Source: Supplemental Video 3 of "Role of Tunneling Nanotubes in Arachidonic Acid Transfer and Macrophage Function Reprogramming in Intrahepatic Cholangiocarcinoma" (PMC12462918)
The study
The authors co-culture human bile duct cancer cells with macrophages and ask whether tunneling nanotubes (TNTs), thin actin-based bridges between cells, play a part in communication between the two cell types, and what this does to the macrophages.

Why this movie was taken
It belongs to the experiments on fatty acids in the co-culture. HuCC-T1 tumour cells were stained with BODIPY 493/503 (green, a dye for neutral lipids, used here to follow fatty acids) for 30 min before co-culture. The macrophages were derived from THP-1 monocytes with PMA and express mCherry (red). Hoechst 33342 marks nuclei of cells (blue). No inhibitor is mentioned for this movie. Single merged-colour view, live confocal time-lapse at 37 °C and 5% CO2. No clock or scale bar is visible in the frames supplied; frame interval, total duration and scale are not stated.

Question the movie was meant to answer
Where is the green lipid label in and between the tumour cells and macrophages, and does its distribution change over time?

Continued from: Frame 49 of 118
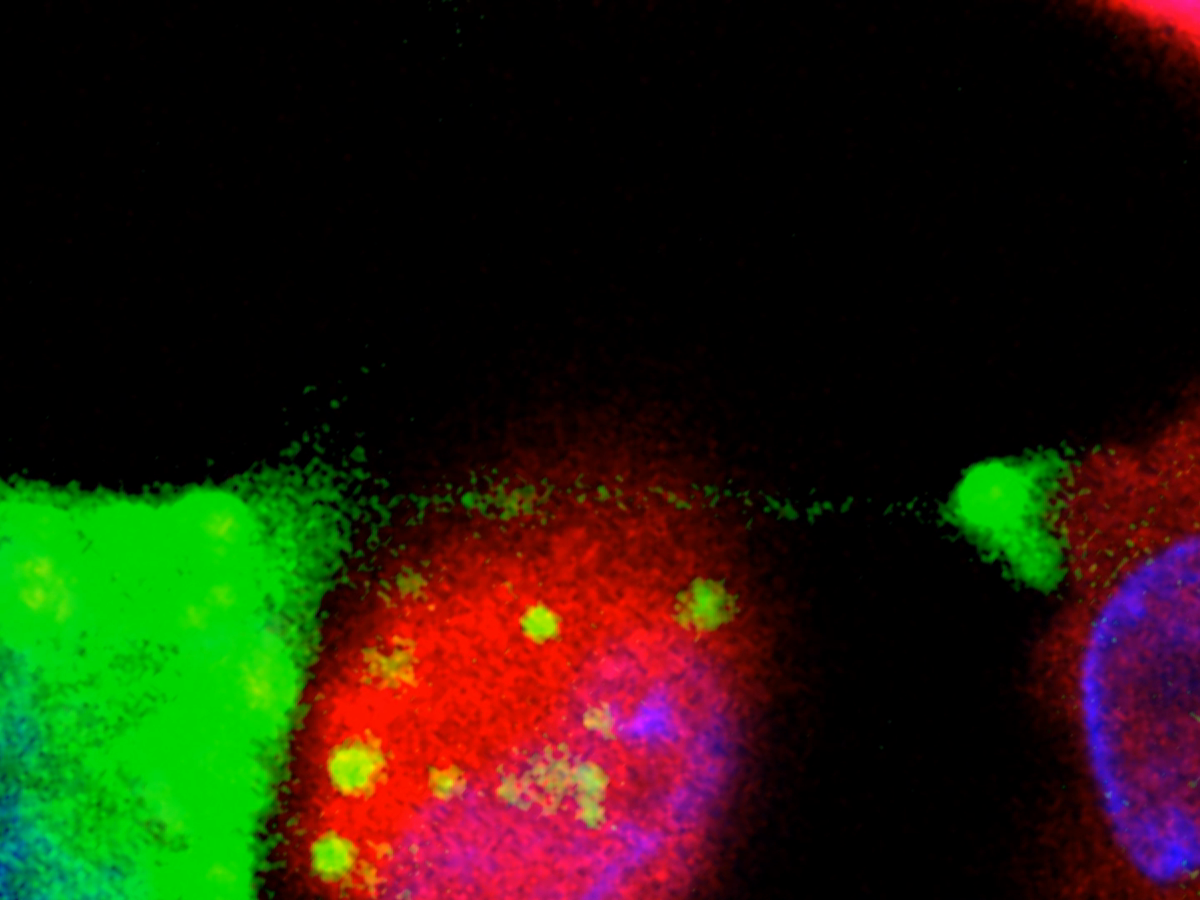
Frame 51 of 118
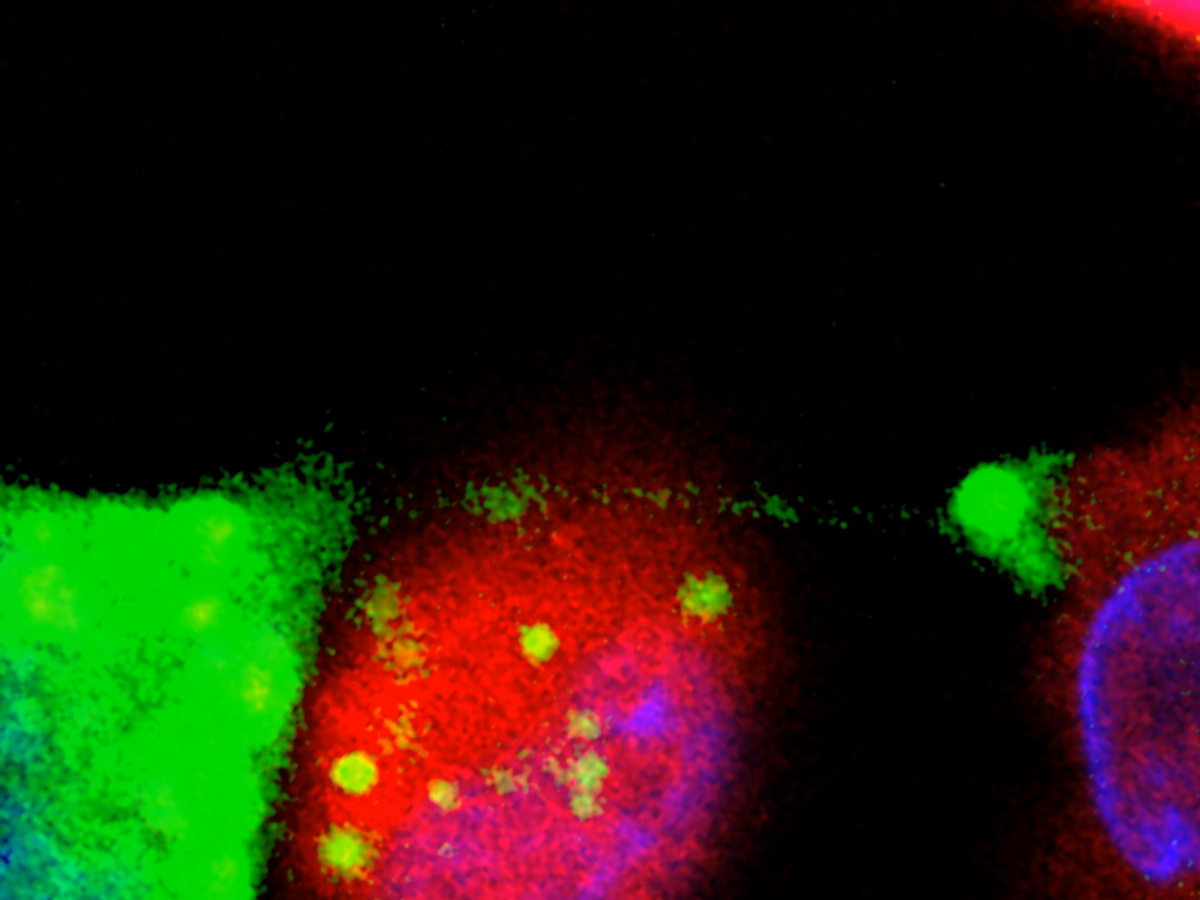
The tumour cell has lost its thin outward extension in this fifth distinct time point: the sparse line angling away from the macrophages is gone, leaving a blunter dim fringe at the frayed corner. A short-lived actin-driven protrusion that pulled back would do this, but a weak structure slipping out of focus would too. Its margin and the bodies just inside it draw back a little further together, which fading alone would not cause.

In the near macrophage, lipid bodies keep shifting without a shared direction. The mid-cytoplasmic one moves about half its width back toward the nucleus, reversing its last step, and the cluster over the nucleus separates into smaller bodies. The dim body nearest the frayed corner brightens again and lies almost end to end with its neighbour. Its repeated fading and return favours focus changes over new arrivals. The large round body narrows as a streak reappears apart from it, which fits two overlapping bodies parting.

The trail's patches strengthen again. The one over the macrophage is where it was, but the gap patch lies about half a large-body width nearer the tumour cell than at frame 21. The first could be a fixed swelling; the second is not clearly fixed, and its shift is away from the second macrophage. The rounded body stays at that cell's edge, so transfer remains unproven.

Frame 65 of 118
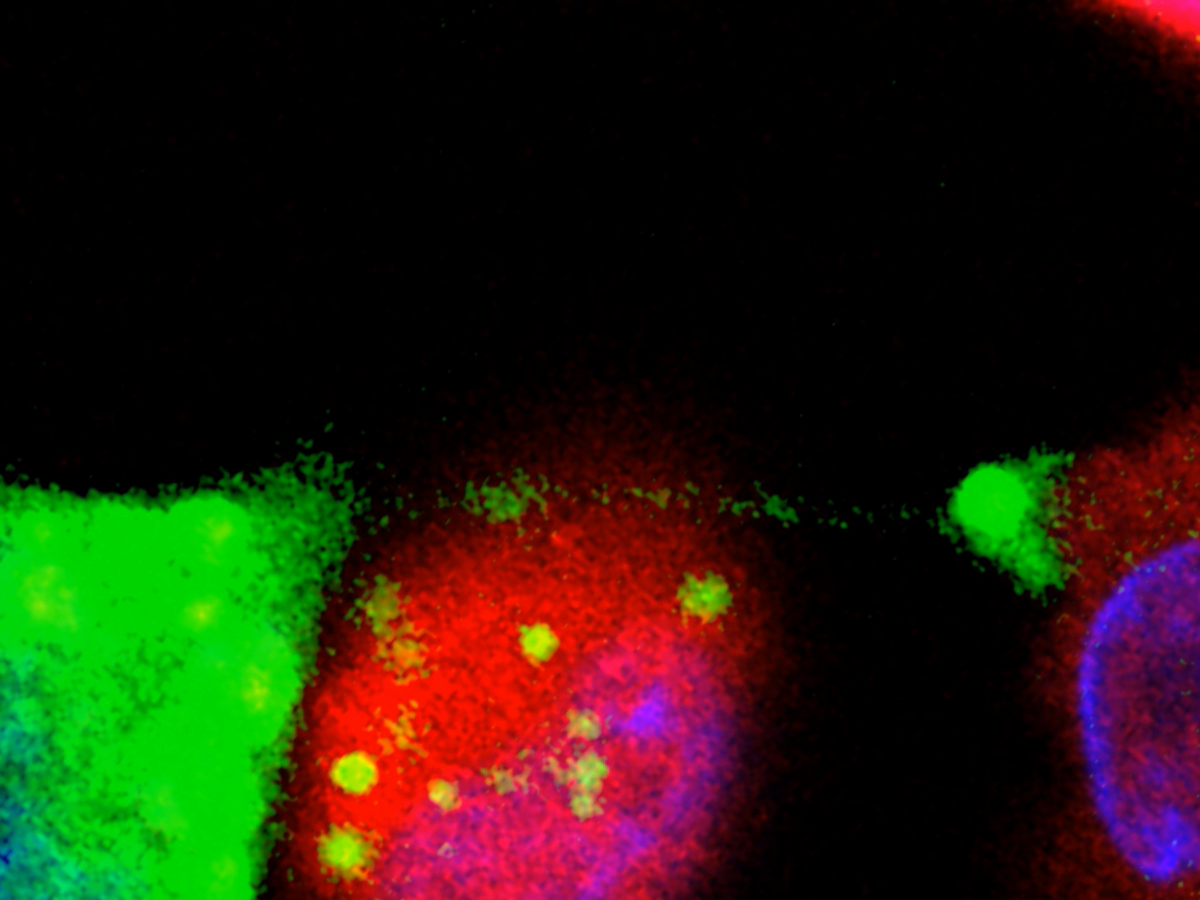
The cells show no new activity in this interval: the near macrophage's lipid bodies, the tumour cell's blunt fringe, the trail's two patches and the rounded body all repeat down to the fine speckle. This is the fifth time point held on screen, so it adds no evidence that the patch over the macrophage is lodged or that the gap patch is moving toward the tumour cell.

The held image does show sparse, faint BODIPY specks over the second macrophage's cytoplasm beside the rounded body, more than in the empty background. They could be traces of lipid or dye in that cell's membranes, perhaps leaked from the body or taken from the medium, but detector noise or signal spilling over from mCherry could look the same. Similar specks, no weaker, lay there at frame 1, so they are not accumulating. None forms a discrete droplet like those in the near macrophage, so delivery into the second macrophage remains unproven.

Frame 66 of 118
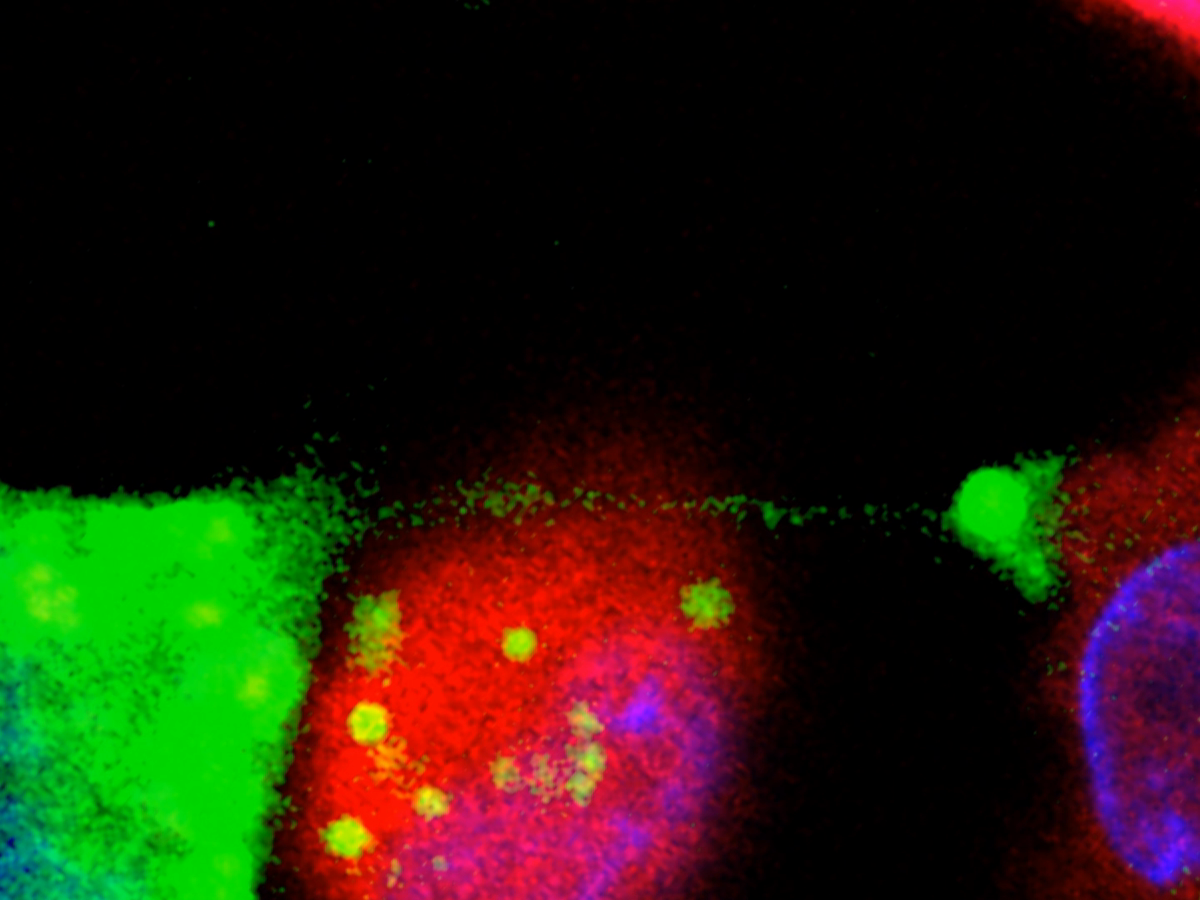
The near macrophage moves its large round lipid body about one body width along the tumour-facing side, toward the frayed corner, in this sixth distinct time point. This is among its longest steps so far. The nucleus stays put, and the neighbouring streak and small body shift slightly the other way, so a motor-driven run along a microtubule is plausible, assuming this is the same body. It runs along the cell margin rather than inward from the tumour cell, so it does not trace uptake. The mid-cytoplasmic body moves half its width away from the nucleus, while the two dim bodies nearest the corner now form one elongated patch, by clustering or overlapping in projection.

The trail now runs more continuously from the tumour cell's corner to the rounded body, which supports one connected strand. Its patch over the macrophage has spread and thinned, weakening the fixed-swelling reading there. The gap patch persists slightly nearer the tumour cell, with a second dense stretch beyond it at the near macrophage's far edge. The tumour cell's corner fringe dims as its margin draws back again. The rounded body holds its place, so transfer remains unproven.

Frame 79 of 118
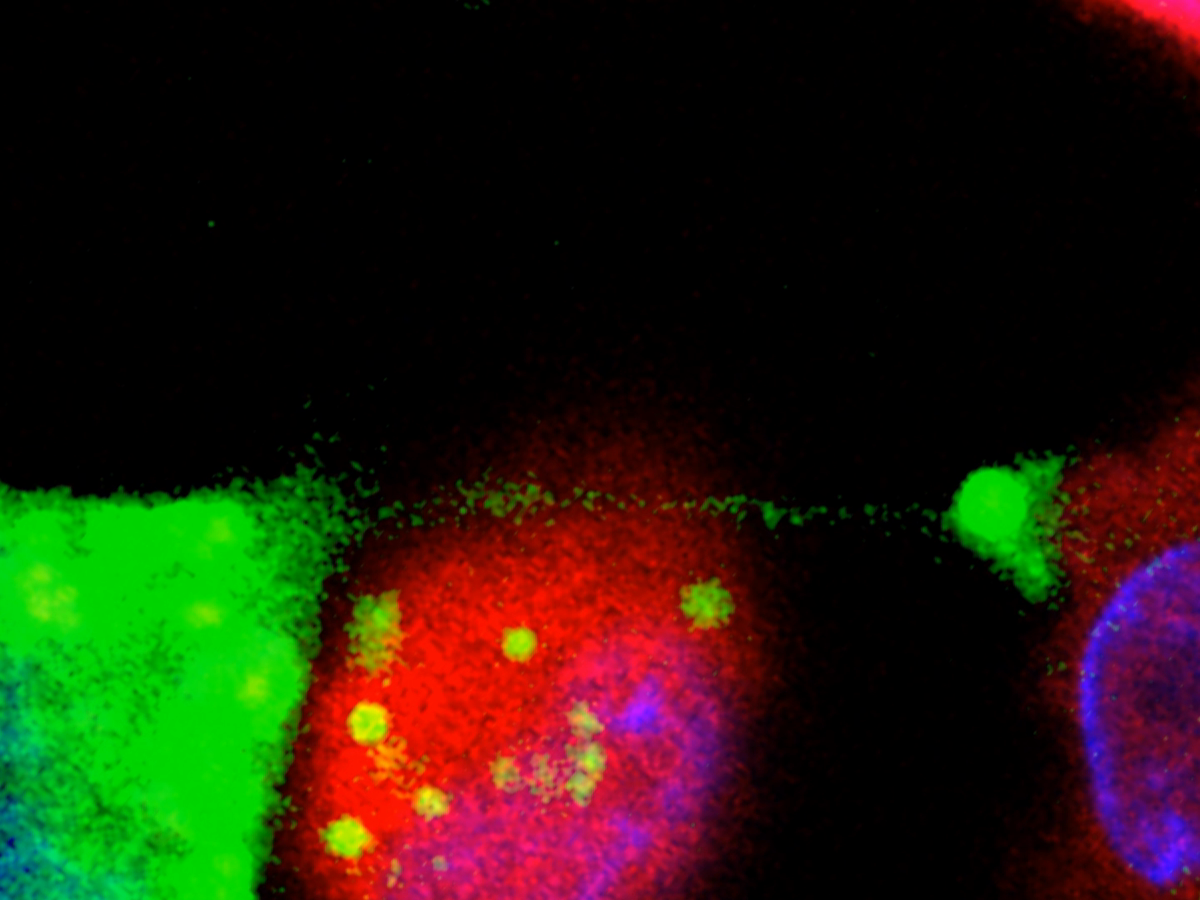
The cells show no new activity here: the near macrophage's lipid bodies, the tumour cell's frayed corner, the trail and the rounded body all repeat down to the fine speckle. This is the sixth time point held on screen, so it cannot show whether the large body's run along the tumour-facing margin has ended or whether the strand is stable.

The held image does show how the strand relates to the near macrophage. It crosses that cell's dim, probably thin or out-of-focus margin and continues into the gap, with no visible branch or ending there. Unlabelled cytoplasm separates it from the macrophage's discrete lipid bodies. The strand therefore probably passes over or alongside this cell, and nothing here identifies it as the source of those bodies. Delivery at another focal plane, or before filming, remains possible, as does uptake by another route or dye reaching the macrophage's own droplets.

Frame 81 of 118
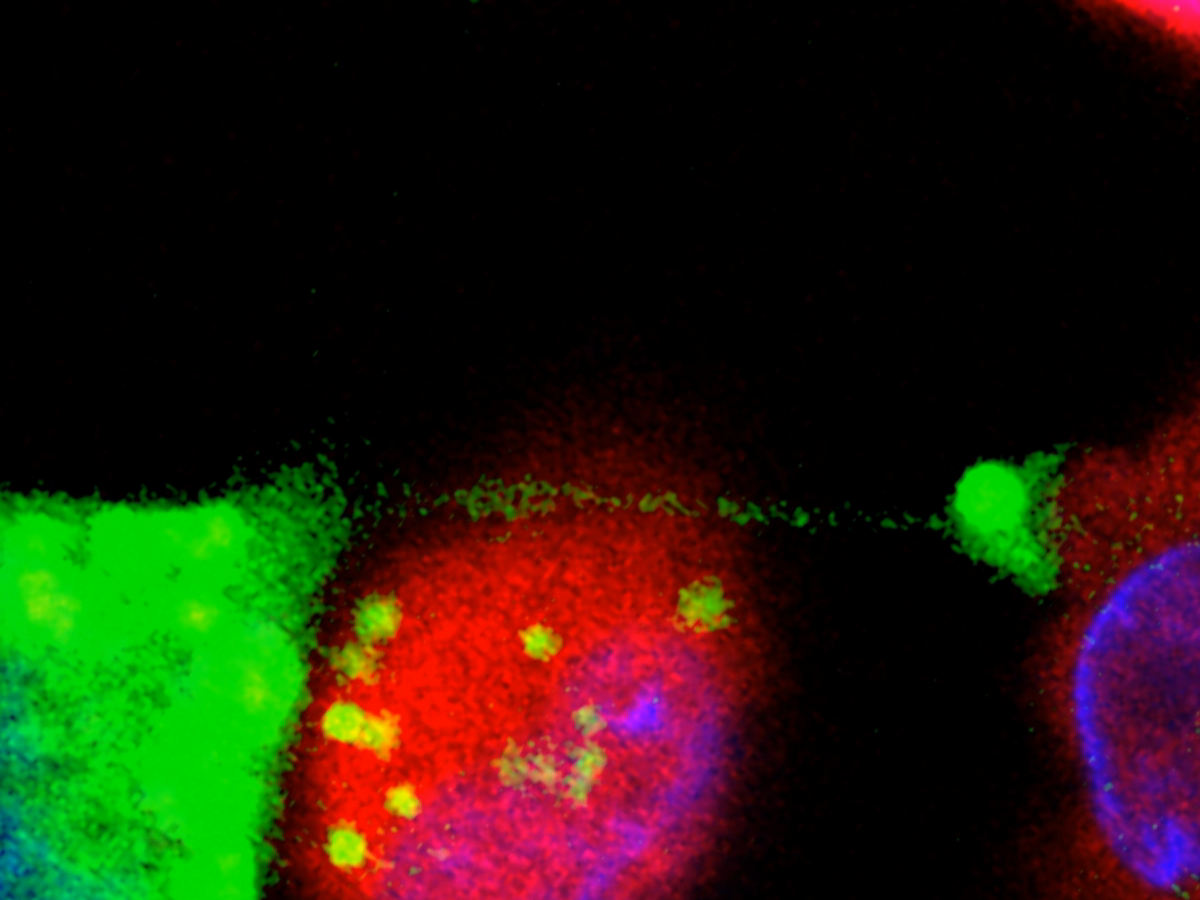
The near macrophage moves several lipid bodies toward its tumour-facing edge in this seventh distinct time point. The large round body stops following the margin and shifts about half its width toward the tumour cell, while the small body below moves most of its own width the same way. The mid-cytoplasmic one goes the opposite way, toward the nucleus, which holds still. This fits separate motor-driven or jostled organelles, and the edgeward steps do not trace uptake.

The elongated patch near the frayed corner resolves into two bodies, so the earlier merging was probably close packing or overlap rather than fusion. The former streak now abuts the large body as a compact lobe; docking or overlap could explain this.

The tumour cell's dim fringe keeps about the same amount of label, reshaped into a more even wedge, while its margin continues to draw back slightly. The trail's patch over the macrophage is denser again near its old site, reviving the swelling reading there. The gap patch breaks up, leaving its densest stretch at the near macrophage's far edge, nearer the tumour cell, and a weaker part farther out. No packet is followed into the second macrophage.

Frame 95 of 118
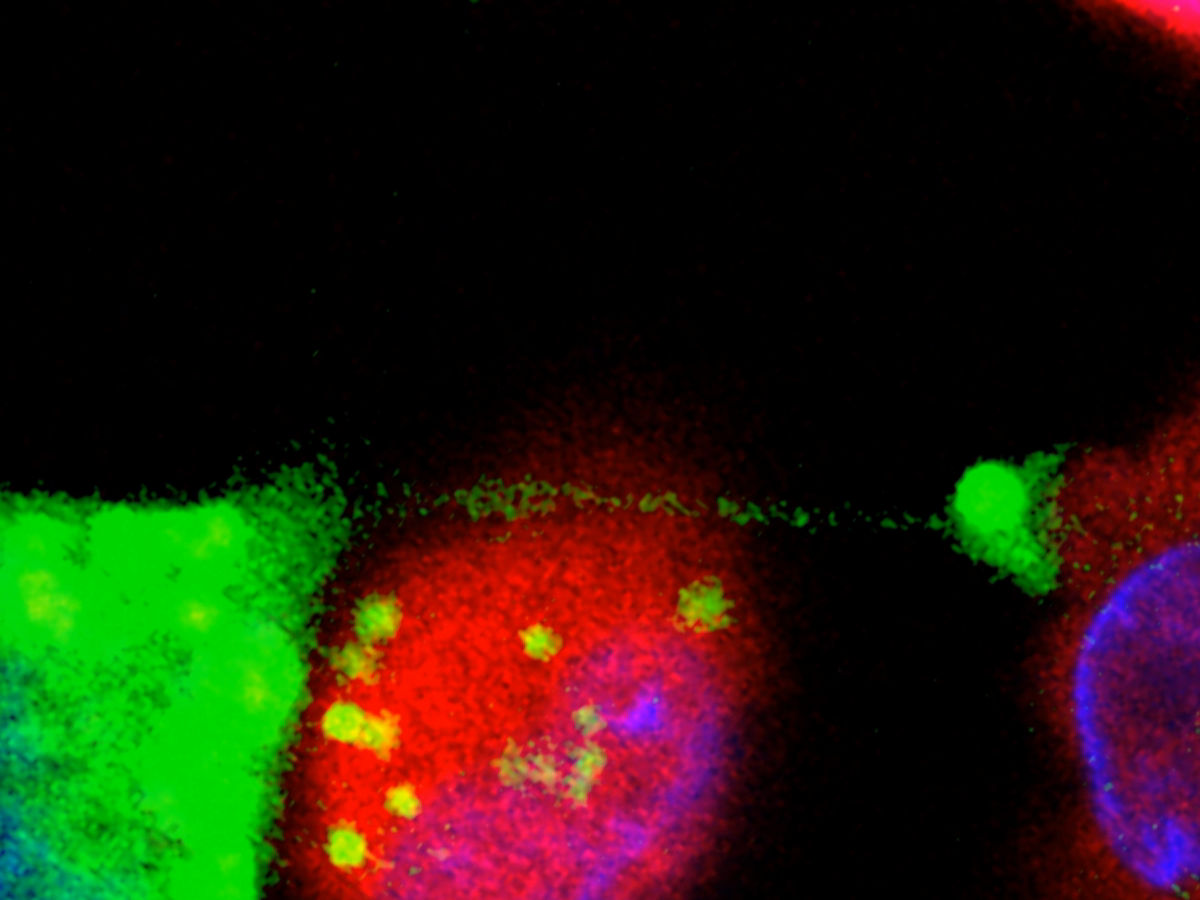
The cells show no new activity in this interval: the near macrophage's lipid bodies, the tumour cell's wedge, the trail and the rounded body all repeat down to the fine speckle. This is the seventh time point held on screen, so it cannot show whether the large body and its lobe stay docked, or whether the trail's patch is fixed.

The held image does refine what mCherry says about these bodies. A lipid droplet's core should exclude a soluble protein, and mCherry is somewhat weaker at each discrete body than in the cytoplasm around it, including the one at the thin far edge; the drop ranges from a few percent to about a fifth. The remaining signal probably comes from cytoplasm above and below, with possible dye spillover. Bodies lying on the cell surface would not be expected to do this, so together with their independent shuffling it places most of them inside the macrophage, although bright BODIPY signal could itself distort a merged image. It does not separate droplets from lipid-filled endosomes.

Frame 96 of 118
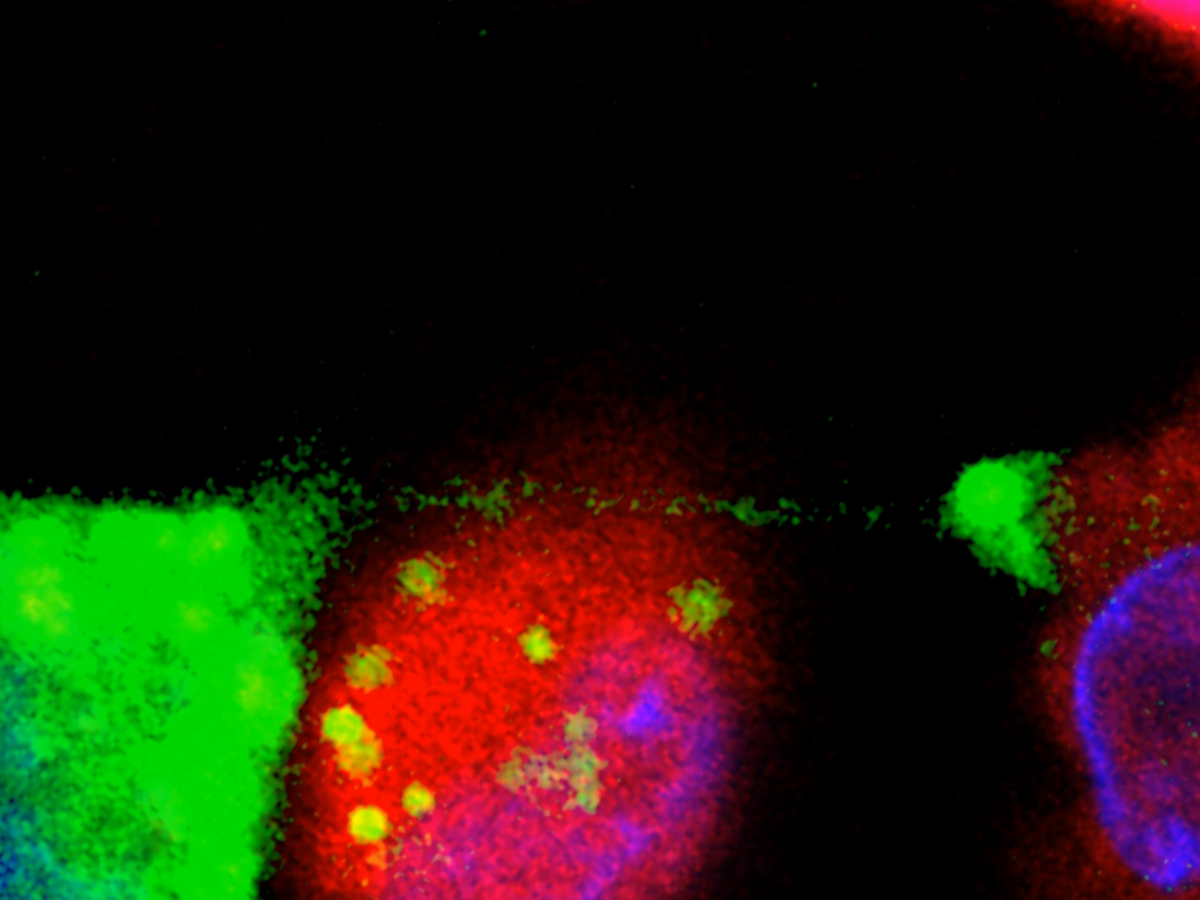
The near macrophage carries one lipid body nearly one and a half widths along its margin, away from its tumour-facing side and closer to the strand, in this eighth distinct time point. This is among the longest steps so far, assuming it is the same body. Its close neighbour barely shifts and the nucleus stays put, so a motor-driven run along a microtubule is plausible. Two lower bodies step inward, while the mid-cytoplasmic one holds still. This remains traffic of existing bodies, with none seen entering from the tumour cell; a gap still separates the travelling body from the strand.

The compact lobe stays against the large round body but swings around it, from its inner side to along the margin. Contact kept through that turn favours docking over chance overlap.

The tumour cell's wedge thins, and the strand becomes more broken. Its patch over the macrophage shrinks and lies nearer the tumour cell, while the gap patch gathers into one compact spot. Neither moves toward the second macrophage. A faint speck appears at that cell's edge below the rounded body, but one time point cannot establish delivery.

